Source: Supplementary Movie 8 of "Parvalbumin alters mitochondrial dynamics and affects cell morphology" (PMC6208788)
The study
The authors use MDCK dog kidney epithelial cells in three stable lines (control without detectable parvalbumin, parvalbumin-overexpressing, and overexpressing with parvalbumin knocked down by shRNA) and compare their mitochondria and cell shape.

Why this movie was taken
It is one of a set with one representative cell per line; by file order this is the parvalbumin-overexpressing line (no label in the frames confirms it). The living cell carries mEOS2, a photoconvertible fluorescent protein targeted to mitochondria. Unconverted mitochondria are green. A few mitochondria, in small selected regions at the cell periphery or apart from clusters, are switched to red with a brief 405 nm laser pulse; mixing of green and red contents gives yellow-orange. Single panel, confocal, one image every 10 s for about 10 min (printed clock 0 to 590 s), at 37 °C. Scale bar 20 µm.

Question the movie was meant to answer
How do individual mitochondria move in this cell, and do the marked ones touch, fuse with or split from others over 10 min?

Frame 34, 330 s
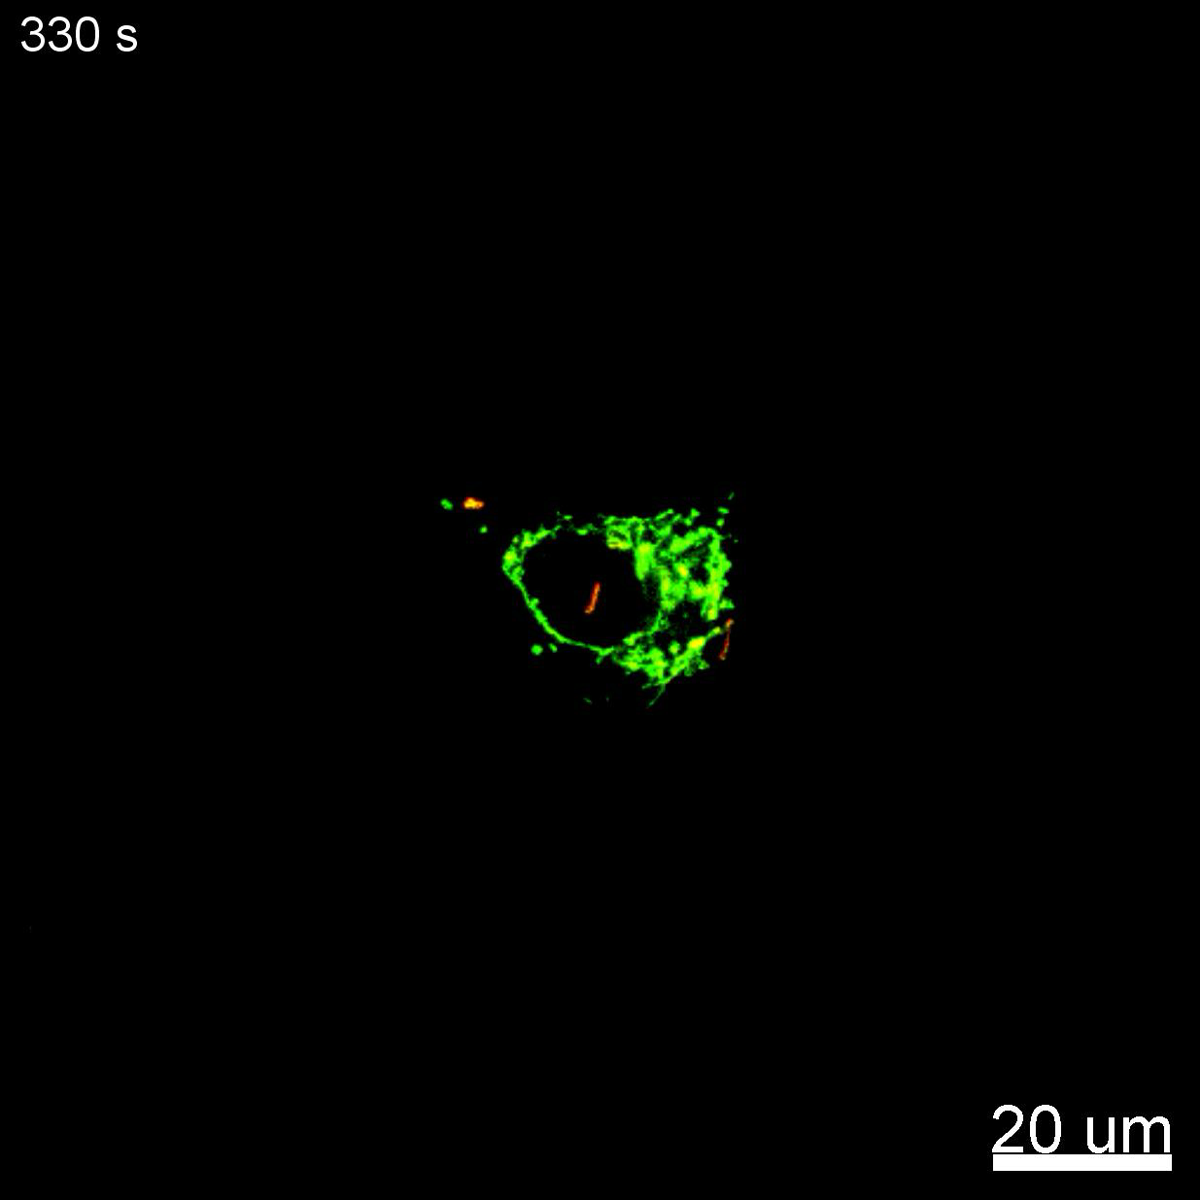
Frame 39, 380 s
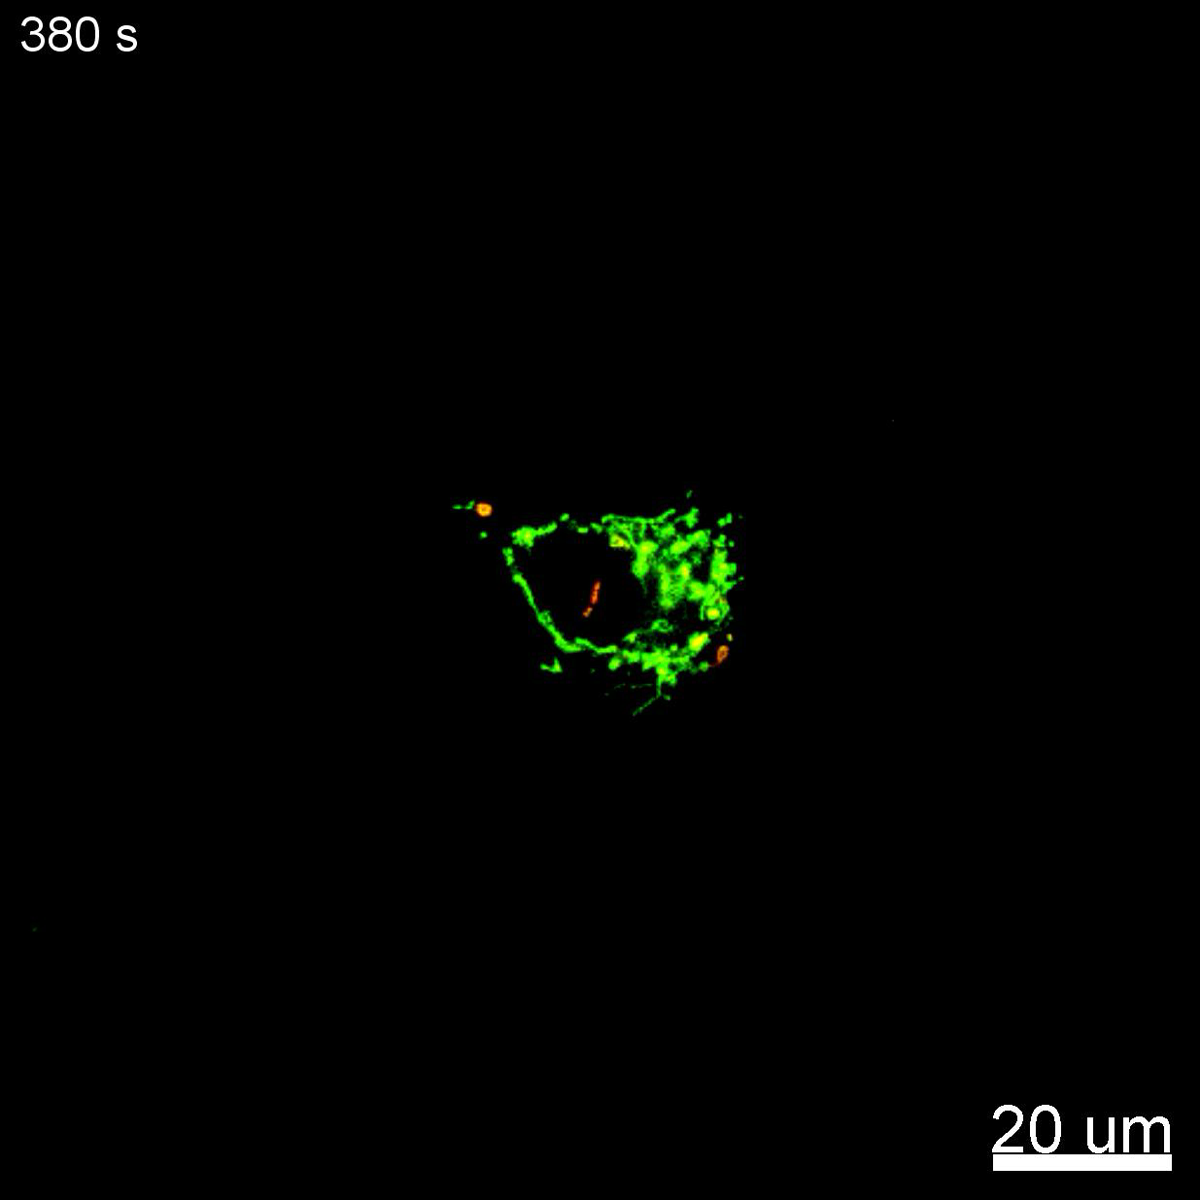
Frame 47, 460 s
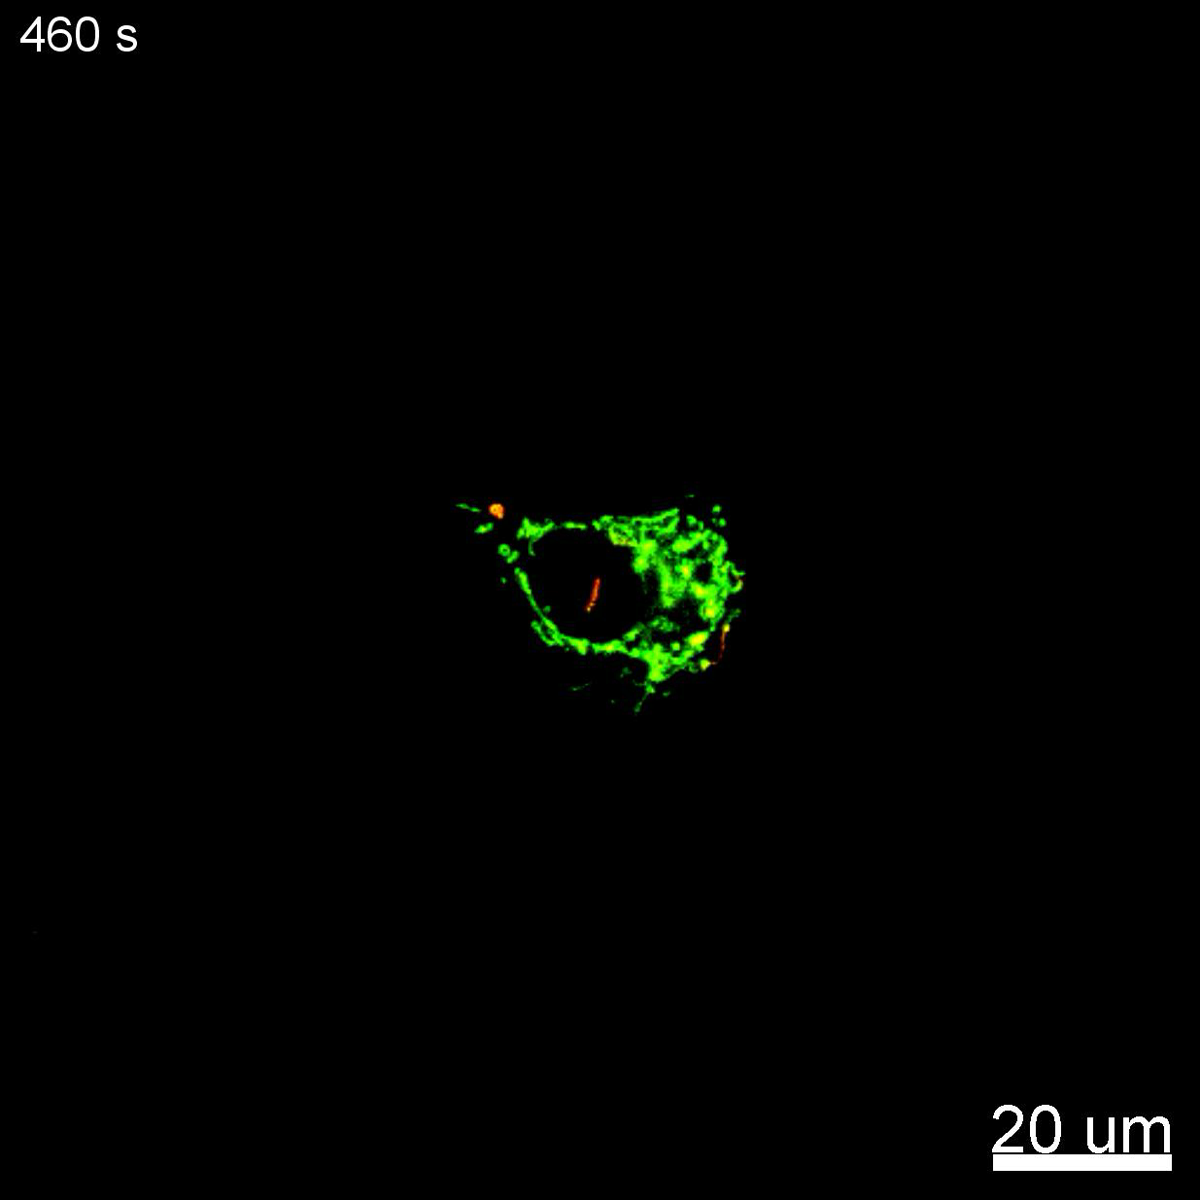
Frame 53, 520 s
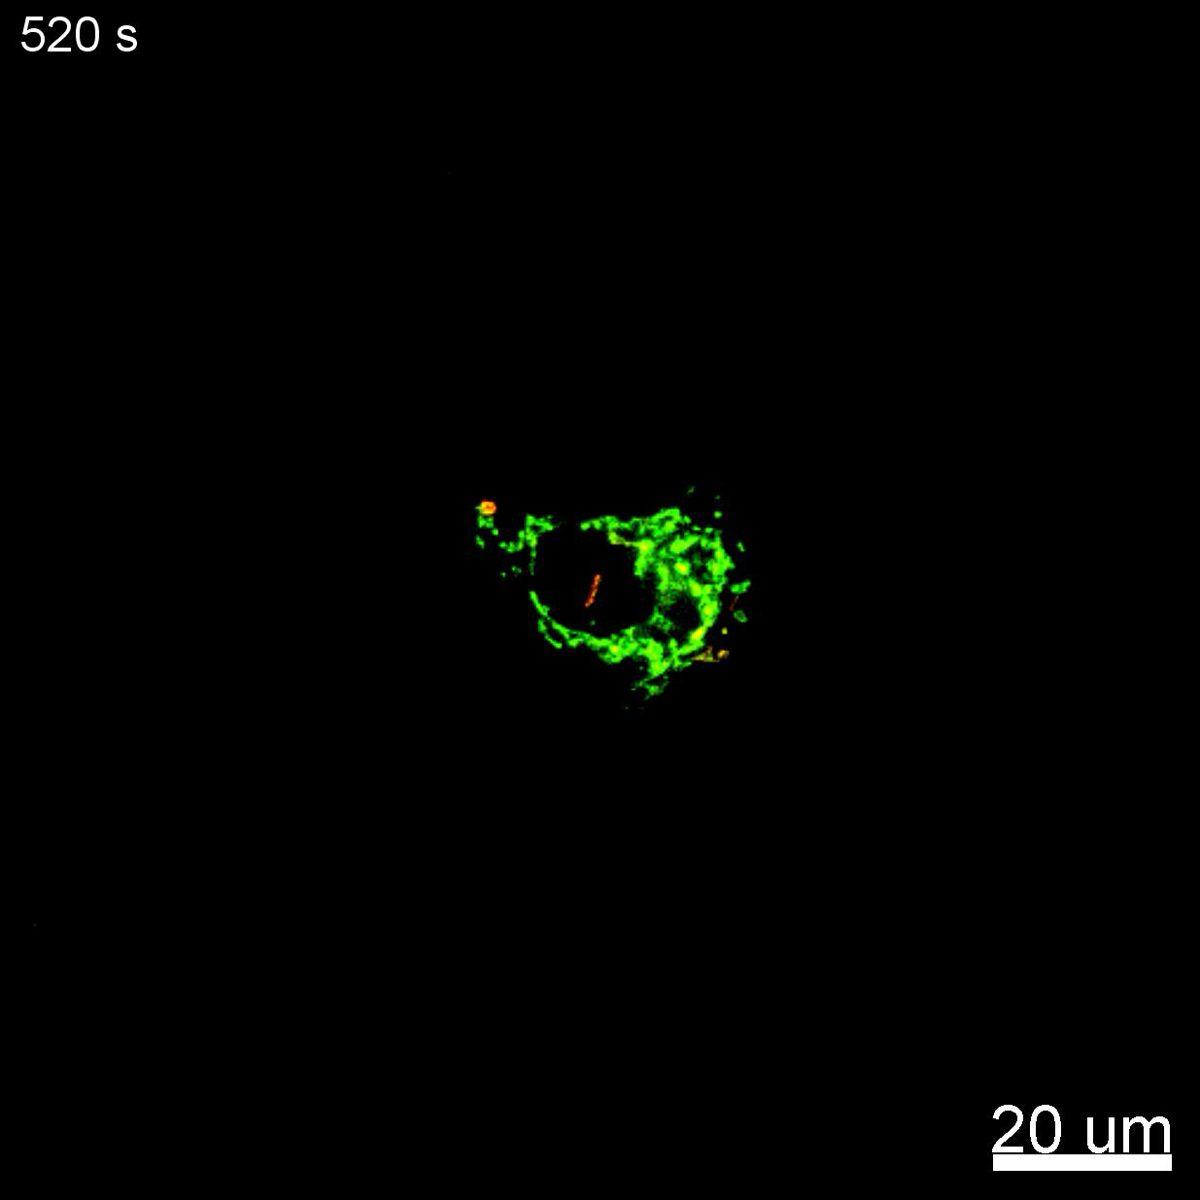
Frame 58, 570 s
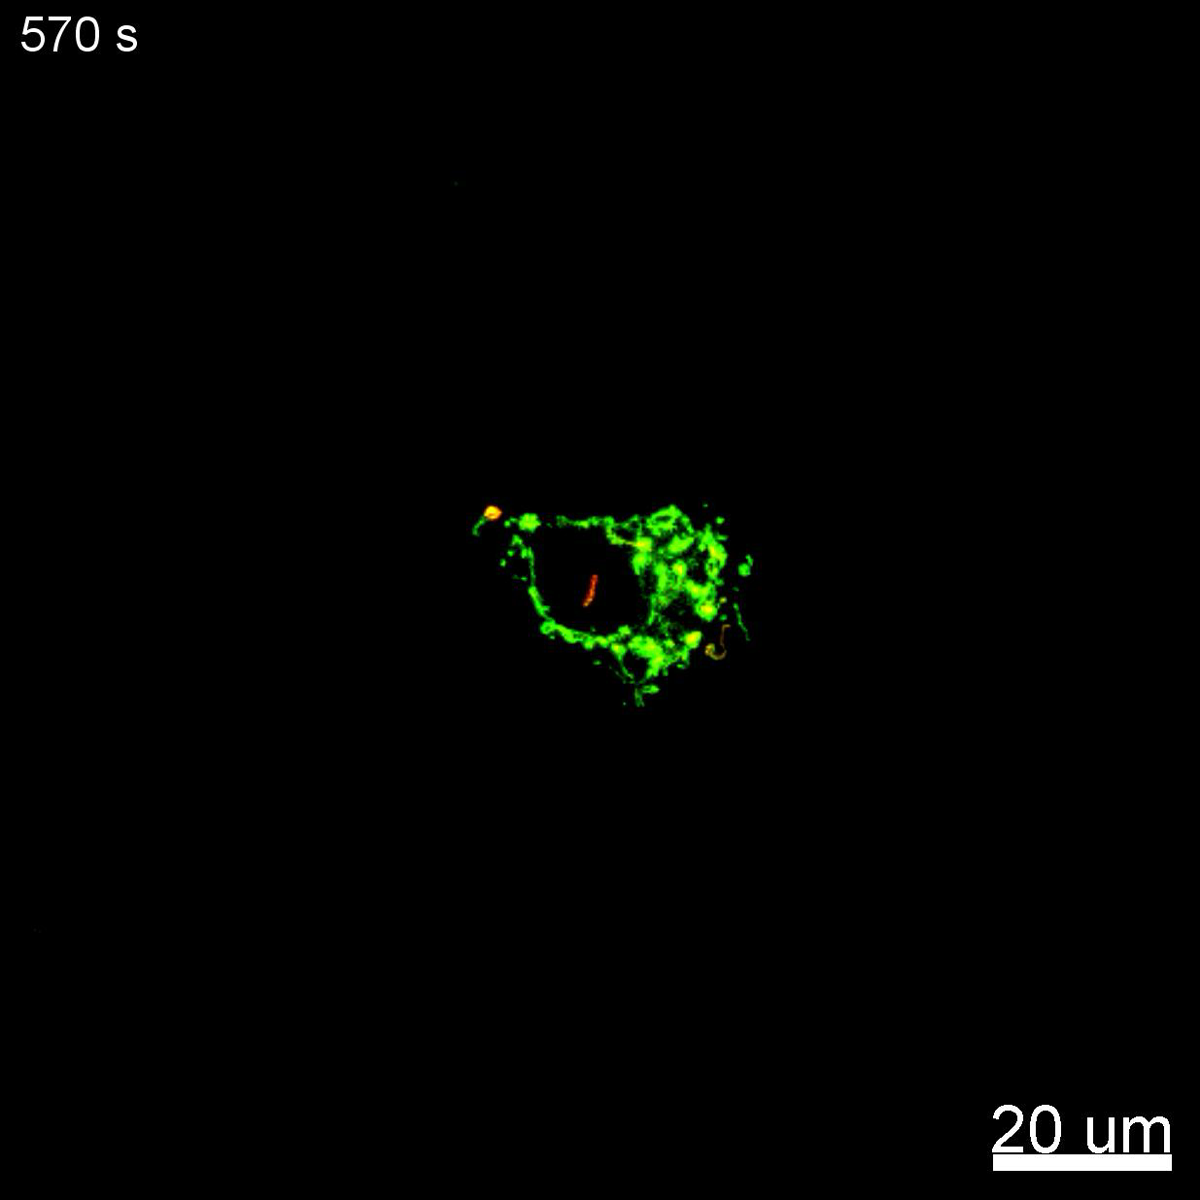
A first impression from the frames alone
Probable fusion product keeps its mixed contents in a short tubule and does not spread into the dense network. The converted spot is replaced by a mixed-signal patch between 320 and 330 s. The patch later reshapes into a thin tubule but stays local to the end, more than 4 min later. Matrix proteins in a continuous mitochondrion normally equilibrate within seconds. If this was fusion, the small mitochondrion therefore joined one short unit, and the crowded cluster that looks continuous is probably a packed set of separate matrices. The slow fading leaves room for limited later exchange or bleaching.

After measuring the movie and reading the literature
Fused mitochondrion keeps most marked contents for minutes
In one event in one cell, a red-marked mitochondrion at the edge of a crowded green cluster appears to have mixed its contents with one small neighbour within 10-30 seconds, and for about two minutes afterwards no large loss of red into the surrounding cluster was detected.

Mitochondria crowded beside the nucleus often look like one continuous network. This movie gives one chance, at one corner of one cell, to see whether a marked matrix protein delivered by fusion runs through the crowd. Physical connection could not be tested: there is no membrane marker, z-stack or raw data, and my measurement was not validated on the paper's own fusion example, because automatic tracking there failed.

The small converted mitochondrion beside the rod touches the cluster corner from about 240 s. Until 320 s, 58-84 pixels have red/green above 0.8; at 330 s one does, and 0-9 until 460 s. Half-maximum red area goes from 80 to 136 pixels and peak red from 236 to 195. The step is not perfectly clean: the red had already shifted and widened at 300 s, area and peak partly reverse at 340 s, and the red's second moment shows no sharp step. Matrix mixing over 10-30 s remains the best reading, about 85% by my judgement; overlap in depth is the main rival.

Corrected red is 14.2k before, 15.2k just after and 14.4k up to 440 s; a fixed window agrees. On screen the patch is joined to about 9,300 pixels of cluster at one threshold, but only 478 at a stricter one. Even dilution would leave about 2% or 38% of the red; nearly all is retained. A leak of 10-20% could be missed. The retention is seen; a closed matrix is inferred.

After 460 s the evidence turns equivocal. Patch red more than halves while rod red holds, so bleaching alone does not explain it. Green falls in parallel with a constant ratio, which suggests thinning or leaving the plane. However, the tubule also reaches a blob whose red rises slightly, within the range seen before the event and in a control area. The reader's 'more than 4 min' is supported for about 2 min and undecided afterwards (about 50%). The statement about the whole cluster is untested.

None of the 3 other movies opened gives a clear comparable cluster event. Movie 10, the published fusion example, shows a short mixed product away from clusters, by eye.

The paper counts fusions; in the passages and the two mEOS2 figures I opened (Figs 5 and 6) it does not measure where contents go. The principle is known: in PMC3981180, mitochondria that appear fused by confocal do not allow free matrix GFP diffusion. What is left is a single ordinary MDCK example, with no evidence of a link to parvalbumin.

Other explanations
1. Overlap in z without fusion, about 12%. For: single plane; the spot overlapped green from 240 s; area and peak partly reverse at 340 s. Against: the >0.8 count goes from 66 to 1 and stays 0-9 for over 2 min; no separate red object returns.
2. Fusion with slow exchange into the cluster after 460 s, about 40%. For: patch red more than halves while rod red is stable; tubule reaches the blob; small blob rise. Against: green falls in parallel, ratio constant.
3. Bleaching: unlikely as sole cause (rod). Thinning or leaving the plane is the favoured cause of the late loss, not proven.
4. Compression or saturation making the patch look uniform, about 5%; block stripes are visible in the patch.
5. Transient (kiss-and-run) fusion: no re-separated partner seen in 10 s frames; not excluded.
6. A constriction or barrier inside a physically joined network rather than separate units: cannot be distinguished.

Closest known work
Nearest: PMC3981180 (opened). Matrix photoactivated GFP reaches its maximal area in 2 s, about 3-fold smaller than pH-flash areas; mitochondria that appear fused by confocal do not allow free diffusion of matrix GFP. Same: apparent continuity without free matrix exchange. Different: probe activated within the network, other cells, no marked unit entering by fusion. Left as new: only a single MDCK example of entry by fusion followed by about 2 min retention.
PMC3359327 (opened): fusion/fission in HeLa and MEF with matrix-GFP/DsRed mixing as a check; no retention test at a cluster seen in the passages read.
PMC13079940 (opened): theory of physical versus social networks, proposes local photoconversion as a test.
PMC3962456 (opened): contrary case, rapid matrix-GFP transfer through muscle networks.
PMC6208788 (source, opened): defines and counts such fusions.
PMC8301041: abstract only. Collins 2002, Twig 2008 and Liu 2009 are cited in papers opened but were not available; as remembered they are the classic precedents.

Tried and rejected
Red and mixed pixel counts in the three full-cell movies are dominated by bleed-through and bright mitochondria (mixed pixels before conversion 250, 317 and 6,107), so lines were not compared. Automatic tracking of the Movie 10 fusion failed (lettering and bright objects in the mask), so my measurement was not validated on a known fusion; that event was judged by eye. Red second moment gave no clean step. Blob red as a spread test failed: saturated green, red already rising before fusion. Loading all movies together ran out of memory.

